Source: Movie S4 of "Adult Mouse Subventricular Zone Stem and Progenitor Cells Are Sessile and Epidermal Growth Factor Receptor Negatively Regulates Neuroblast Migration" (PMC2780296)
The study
The authors use two-photon time-lapse imaging of acute brain slices from 1–2-month-old GFP transgenic mice, followed by immunostaining of the same slices, to ask which cell types of the adult subventricular zone (SVZ) and rostral migratory stream (RMS) move, and whether the epidermal growth factor receptor (EGFr) has a role in motility.

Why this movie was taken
It shows the RMS in a 300 µm sagittal slice from a nestin-GFP mouse, with no drug treatment described. In this line GFP (shown in white) labels a relatively small number of SVZ cells, a subset of stem cells, progenitors and neuroblasts, so single cells can be followed. Blue and red arrows mark two individual cells chosen for tracking. The slice was fixed afterwards and stained for EGFr; that staining is not in the movie. Single panel; 51 optical sections 1 µm apart every 3 min; the clock (h:min) runs from 00:03 to 01:42. Field 284 × 295 × 51 µm; scale bar 50 µm.

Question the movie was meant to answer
Do individual GFP-labelled cells change position over the recording, and if so, how do their paths and speeds compare?

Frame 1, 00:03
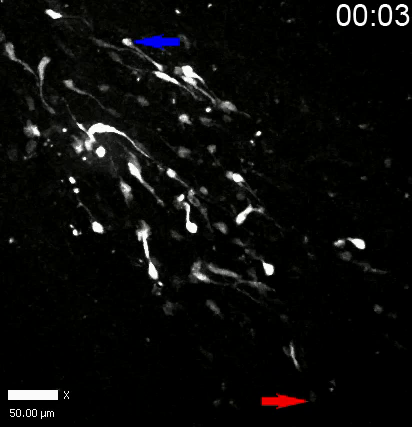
The rostral migratory stream (RMS) is the route by which the adult brain sends new neurons from the subventricular zone to the olfactory bulb. From other work, neuroblasts travel in chains through astrocyte-lined corridors. Each extends a leading process, and microtubules and dynein, with myosin contracting behind, then pull the nucleus forward in steps, so cells alternate between runs and pauses. Slower or stationary progenitors and astrocyte-like stem cells share the tissue.

Nestin-GFP lights only a subset of these cells, so the dark spaces probably hold many unlabelled neighbours. Its brightness cannot by itself assign a cell's type, partly because GFP outlasts promoter activity and depth also affects signal.

At the start, many labelled cells are elongated, with a compact soma and one or two processes lying along a shared oblique axis, as expected of migratory cells in a stream. Some bodies sit at opposite ends of their processes, so polarity is not uniform, and a few cells are bent or rounded. One tracked cell is bright with a thin process; the other, at the far end of the stream, is barely detectable.

A single time point shows polarity, not movement. The coming frames test which cells translocate, which way, how fast and how steadily.

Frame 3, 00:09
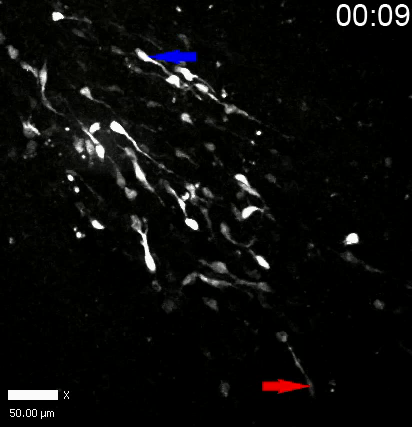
The labelled cells now show that they migrate individually, and that the stream carries traffic in both directions. The bright tracked cell moves its soma forward along its thin leading process, shifting about 20 µm by the scale bar in 6 min, in two similar steps. This fits a nucleus being drawn into an already extended process. I use the scale bar throughout; the stated field size would make every distance about 30% smaller. Several neighbours advance the same way, while a cell deeper in the stream, toward the other tracked cell, moves the opposite way, its soma following its own process. Other bodies barely shift, so drift of the slice cannot explain these paths.

The faint tracked cell creeps opposite to the bright one. A thin process now reaches from its position to a rounded body, but I cannot tell which cell owns it.

The bright arched profile I counted among bent cells separates into two bodies, one pulling away while the other stays. They were probably overlapping neighbours, though a recent division or shed fragment remains possible.

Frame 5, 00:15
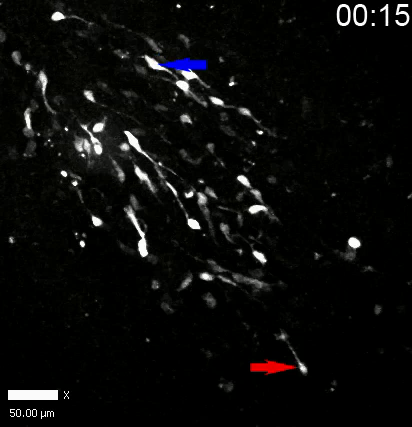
Both tracked cells are now clearly translocating, in opposite directions and with different rhythms. The bright one carries its soma forward about 12–14 µm in fairly even steps, somewhat less than in the previous 6 min. The other makes its main advance in the first 3 min, roughly 15 µm, then almost pauses as its compact soma becomes distinct. The process probably belongs to this cell: its far end stays near the same place, now small and ragged like a growth cone, while the soma closes in and the span shortens. That fits nucleokinesis along an anchored leading process, so the rounded body I noted at its tip was probably its swollen end. The soma's brightening more likely reflects depth than new GFP.

Elsewhere, a bright mid-stream cell advances about 20 µm with a stretched soma and tapered rear, perhaps through rear contraction. One opposing cell moves about 15 µm, while another soma stays parked as a swelling shifts away along its process; whether that is a nearby cell or a pre-nuclear dilation is unclear.

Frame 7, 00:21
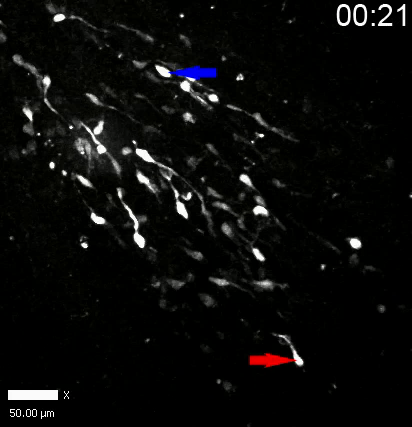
Both kinds of rhythm now show clearly: some cells glide while others wait and then jump. The first tracked cell keeps gliding, its soma advancing about 13 µm in two similar steps. The opposing tracked cell resumes with about 8 µm; its leading process pushes its ragged tip onward and bends, so the anchor I inferred was temporary, and the growth cone is probably exploring again.

Mid-stream, two bright cells with overlapping processes move in opposite directions. One covers about 17 µm steadily, leaving a thin tail. The other stays almost parked for 3 min, then its soma jumps about 16 µm toward the swelling ahead of it. That favours a pre-nuclear dilation over a nearby cell in my last note: probably the centrosome moves ahead, then dynein and myosin bring the nucleus after it. As the pair shifts, their processes separate, indicating distinct neighbours.

A few rounded bodies still hold position, so these movements belong to individual cells.

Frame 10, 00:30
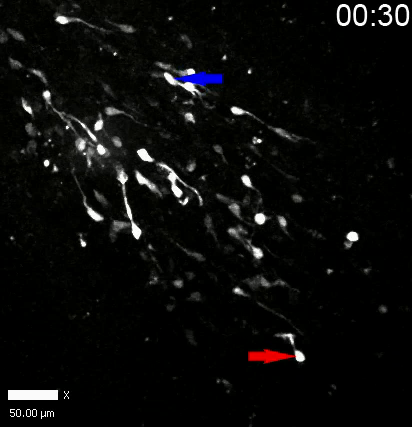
The same cell can both glide and stall, so my split between gliders and jumpers now looks more like different phases of one cycle. The first tracked cell holds its soma nearly still for 6 min behind a stationary neighbour, then moves about 9 µm to meet it; whether contact causes the stall is unknown. The opposing tracked cell creeps only about 4 µm, slowing almost to a stop as its soma rounds and its leading tip spreads into a T, probably sampling new directions.

Mid-stream, one bright cell stops: its soma rounds up and the long process ahead shortens by roughly 30 µm, suggesting retraction, though its end may have left the imaged depth. Its opposing neighbour advances about 19 µm, mostly in the first 6 min, closing on a nearly fixed swelling, as expected of nucleokinesis. Another cell instead pushes its swollen tip about 16 µm while its soma gains 9 µm, lengthening the process. Ahead of the first tracked cell, a soma waits 3 min, then covers most of its 27 µm in the next 3.

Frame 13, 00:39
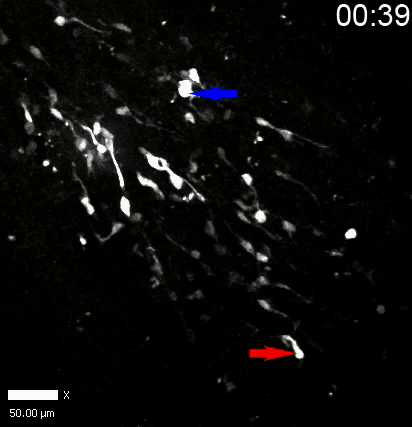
Nuclei are now catching up with leading processes built earlier. The cell I saw pushing its swollen tip ahead of a lagging soma brings that soma forward about 16 µm, then 9, then only 2; as it slows, the process appears to reach further ahead, though another cell may overlap it. This fits nucleokinesis toward a forward centrosome, probably by dynein pulling and myosin pushing. Beyond the first tracked cell, another soma advances about 26 µm, most of it in one 3-min step, along a thin process toward an almost fixed, dimmer body. That body is as large as a soma, so it may be a neighbour lying on the path rather than the cell's own dilation.

The first tracked cell speeds up rather than stalling, gaining about 19 µm as it merges in projection with its stationary neighbour, so contact alone does not seem to stop it, although the two somata cannot be told apart while they overlap. The opposing tracked cell barely moves; its forked tip curls and resolves into one short, thick process, probably direction selection. The rounded mid-stream cell resumes after 3 min, meeting its slower opposing neighbour.

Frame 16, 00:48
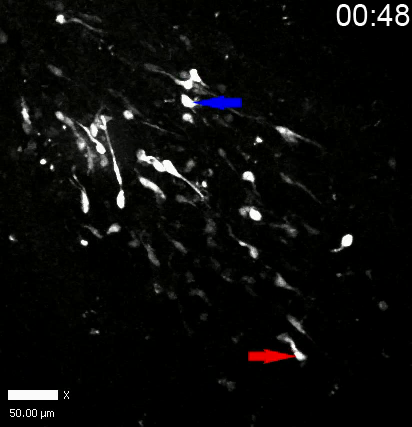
Cells moving in opposite directions now appear to pass each other, so an encounter does not have to block migration. The mid-stream pair close in over 6 min, overlap in projection, then show two somata again; the persisting processes, each now on the far side of its cell, favour passing over rebound, though similar brightness leaves identities uncertain. The first tracked cell, as the movie marks it, also clears its neighbour, gaining about 13 µm in shrinking steps, while a soma left behind it, with a long process the other way, emerges as a separate cell. Their overlap means the marked identity cannot be proved from shape alone.

The soma beyond it covers about 25 µm, slowing as it reaches the dimmer body ahead. That body keeps its own place beside the arrived soma, so it is more likely a neighbouring cell than a swelling holding this cell's centrosome, and the soma's own thin process runs on past it. Near the opposing tracked cell, a dimmer cell covers roughly 35 µm in two jumps around a near-pause, while the tracked one stays parked with its process bent.

A rounded cell outside the main stream shifts about 8 µm as a short process appears on its advancing side. It is probably repolarising, so roundness need not mean a permanently stationary cell.

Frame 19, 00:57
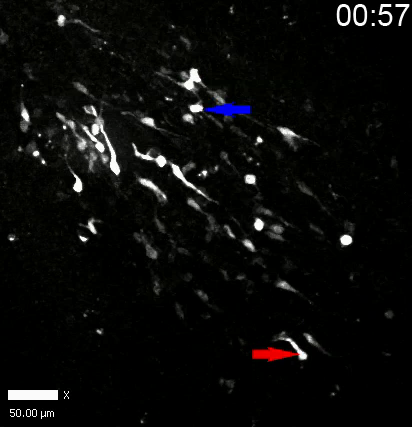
The most striking translocation now is a soma being reeled in along its own long leading process. A bright cell heading against the first tracked cell's direction moves about 14 µm, then 15, then only 2–3, while its process shortens because the far end stays near the same neighbours. This fits nucleokinesis, with probable traction from the tip and contraction behind. Another rounded soma waits 3 min, then elongates and jumps about 13 µm along a process already lying ahead of it.

The first tracked cell pauses similarly, then resumes at roughly 5 µm per 3 min. The opposing tracked cell's soma stays parked, although its leading tip forks and arches again, so process exploration can continue without nuclear movement.

The mid-stream pair separates, supporting passage: one extends its process and advances, while the other's soma waits as its process tapers and bends. The rounded outside cell loses its short process and stops, so the repolarisation I suggested was not sustained.

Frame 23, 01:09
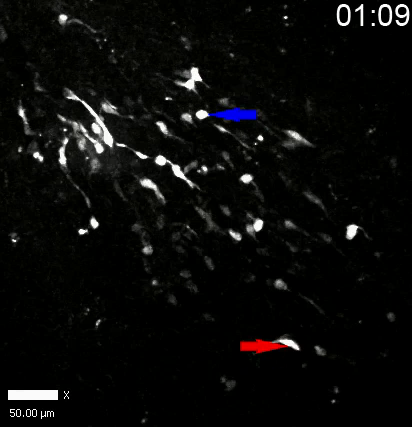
The cells now show the two halves of the migration cycle separately: the leading process extends first, then the soma follows. The opposing tracked cell ends its long pause this way: while its soma stays parked for 6 min, its process forms a longer arch, then the soma stretches into the bend and advances about 14 µm. A bright cell heading the same way reaches ahead while its soma creeps about 3 µm per frame, then moves roughly 9 and 13 µm. Growth-cone traction followed by dynein and myosin moving the nucleus probably explains both.

The first tracked cell elongates and gains about 8 µm, then stalls and rounds up; the thin profile ahead could be its process or another cell.

Mid-stream, both somata wait while one process extends about 18 µm and the other shortens about 20 µm, so process dynamics do not guarantee translocation.

A rounded cell outside the stream regrows a curved process and shifts about 10 µm, so its earlier stop was only temporary.

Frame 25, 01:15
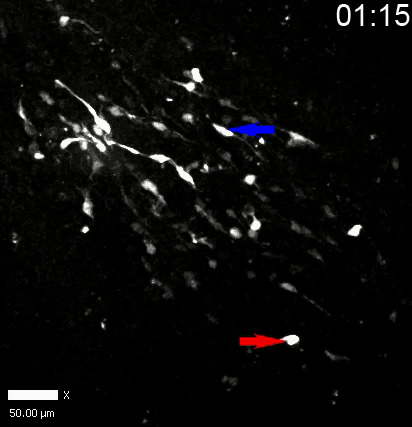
The first tracked cell leaves its stall by a saltatory jump. Its rounded soma tapers and gains about 5 µm in 3 min, then elongates and covers roughly 20 µm in the next 3. It lands where the thin, swollen profile lay ahead of it, so that profile, which I left ambiguous at 01:09, was very probably its own leading process. The process now reaches further forward, fitting preparation of the path before dynein and myosin move the nucleus.

The opposing tracked cell does the reverse: its arch disappears, it rounds up and its soma stays nearly parked, so its last advance was not sustained.

At the edge of the stream, another soma waits 3 min and then moves about 16 µm along a long process that shortens ahead of it. By contrast, a bright upstream cell heading the opposite way from the first tracked cell keeps its process long, as tip and soma each advance roughly 15 µm. Mid-stream, one rounded soma gains about 6 µm as it stretches into the process it already had, so it is probably starting to move rather than repolarising. Outside the stream, the rounded cell reaches out instead: a faint, thin process now runs to a small swelling roughly 40 µm away while its soma hardly shifts.

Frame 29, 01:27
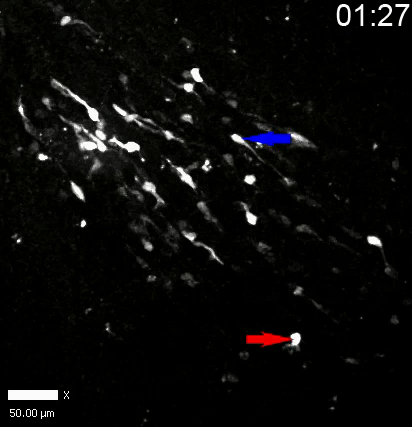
The migrating cells repeat one cycle on independent schedules. The clearest jump comes from a cell at the stream's edge: its soma waits about 9 min while a thin process reaches ahead, then stretches and advances about 18 µm in 3 min, as expected when dynein and rear myosin carry a nucleus along a prepared path. The rounded cell outside the stream does the same in a new direction: its soma bends into the thin process it had just sent out and gains about 22 µm, mostly in two 3-min steps, toward a swelling that holds nearly still. It has therefore repolarised.

The mid-stream cell whose rounded soma I saw stretching out now reels itself in. Its soma moves roughly 8, 12 and 12 µm, then almost stops, while the process tip holds near the same neighbours, suggesting anchorage. Its former partner stays parked despite having processes at both ends.

The first tracked cell gains about 8 µm, nearly stalls for 6 min, then gains about 7 µm. Its thin process now ends in a distant swelling, probably a growth cone, though another cell could overlap there. The opposing tracked cell stays round and parked with only faint, ragged extensions, so it currently lacks an obvious leading process to follow.

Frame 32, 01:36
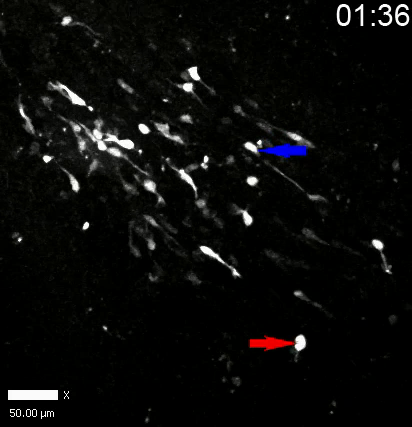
The first tracked cell alternates between moving its nucleus and extending its path. Its soma gains about 10 µm while the distant swelling shifts little; then the soma slows to roughly 3 µm per step as the swelling pushes about 30 µm onward and the process lengthens. This strengthens my reading of the swelling as its growth cone, with traction and nuclear pulling probably taking turns.

A bright cell heading the other way shows the shortening phase: its soma covers roughly 20 µm toward a nearly fixed tip, while its rear tapers to a small bulb, probably through myosin contraction. Beside the mid-stream traffic, another bright cell advances about 14, 9, then 5 µm and ends compact, without an obvious process. A lower neighbour first reaches ahead, then its soma follows by about 11 and 7 µm as it elongates.

The opposing tracked cell stays round and makes no advance. Its soma slips about 5 µm back the way it came, more than the 1–2 µm of nearby stationary bodies, and toward the side where a short, ragged process shows. It is probably retreating slightly or testing the reverse direction, but it has not set off.

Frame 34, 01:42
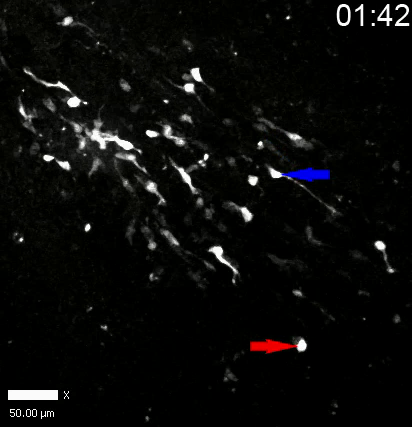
The first tracked cell ends the recording with nuclear catch-up along the path it had just extended. Its soma gains about 8 µm, then jumps roughly 28 µm in 3 min, landing on a thin process now continuous with it, which confirms ownership. The growth cone still advances about 11 and 14 µm, so extension and nuclear pulling can overlap rather than simply take turns, as I suggested.

A cell heading the opposite way covers about 18 µm, then only 4, as its soma draws up to a compact body. That body has held the same place for about an hour, since long before this cell's process reached it, so it is a stationary neighbour rather than the cell's own leading swelling. In the upstream traffic, one bright profile resolves into a rounded soma, still carrying the small rear bulb, and a cell with a long process ahead of it, more likely separating neighbours than a division. The fixed tip I read at 01:36 may therefore have belonged partly to that neighbour.

The opposing tracked cell loses its ragged extensions and stays parked, shifting little more than stationary bodies.

Over the whole recording, cells clearly migrate individually, in both directions and discontinuously; why some stop remains unanswered here.

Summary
RMS cells move individually: each extends a leading process, then its soma follows in bursts separated by pauses. Dynein pulling and rear myosin contraction, known from other work, probably drive this; the movie shows only the resulting shapes and movements.

Between 00:03 and 00:21, labelled cells advanced in both directions along the stream while rounded neighbours barely moved, so slice drift cannot explain their paths. By 00:48, two mid-stream cells had probably passed each other, while another soma ran up to a dimmer neighbour and stopped beside it. Around 00:57, one soma approached its process tip as the process shortened. The blue-arrow cell stalled, jumped about 20 µm by 01:15, then extended its growth cone and jumped about 28 µm before 01:42. The red-arrow cell advanced early, explored with a forked process during a long pause, moved briefly around 01:09, then rounded up without a clear leading process and slipped slightly back. Nestin-GFP alone does not establish which cell types these are.

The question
Yes: individual cells clearly change position, and the two tracked paths differ. By the scale bar, the blue-arrow cell kept one general heading and moved about 200 µm net from 00:03 to 01:42, averaging about 120 µm/h, with stalls and jumps. Its identity through the overlap with a neighbour around 00:39 rests on the arrow. The red-arrow cell moved oppositely, about 38 µm by 00:21, then little by 00:48. It advanced again by 01:15 but lay about 10 µm back at 01:42, a real retreat since stationary bodies moved only about 2 µm. Its net displacement was about 53 µm, or 32 µm/h. The study's own tracing calls these two patterns migratory and exploratory.

The stated field size would make distances about 30% smaller, giving roughly 84 and 22 µm/h. I favour that scale, because another RMS movie from the study has the same stated sampling, a bar that agrees with it and cell bodies of similar sampled size; the study's tracing, however, repeats this movie's bar. In other slices, neuroblasts move at about 115 µm/h while migrating, about half of the time (PMC7556871). Depth movement is missed, so absolute speeds are only partly answered; the contrast is clear.

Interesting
Cells heading opposite ways probably passed mid-stream around 00:48, and afterwards each kept a process on its far side; one later continued that way. Contact may therefore not impose a stop or reversal. I am moderately sure, because similar brightness leaves identities uncertain. Sparse two-colour labelling and full three-dimensional tracking would test it.

The red-arrow cell's process kept forking and bending while its soma paused, and the cell later became round. Process exploration may be separable from nuclear movement, and loss of a stable process may end migration. I am confident of the sequence, not the cause. Imaging centrosomes and microtubules, with local disruption of either, would test it.

A rounded cell outside the main stream, near-stationary at 00:21, extended a process by 00:48, lost it, grew another in a different direction by 01:15, and by 01:42 lay about 30 µm along that new path. It can be followed through nearly every frame, so it very probably repolarised, and roundness need not mean permanent arrest. Longer tracking with centrosome labelling, then staining for doublecortin and EGFr, would test this.

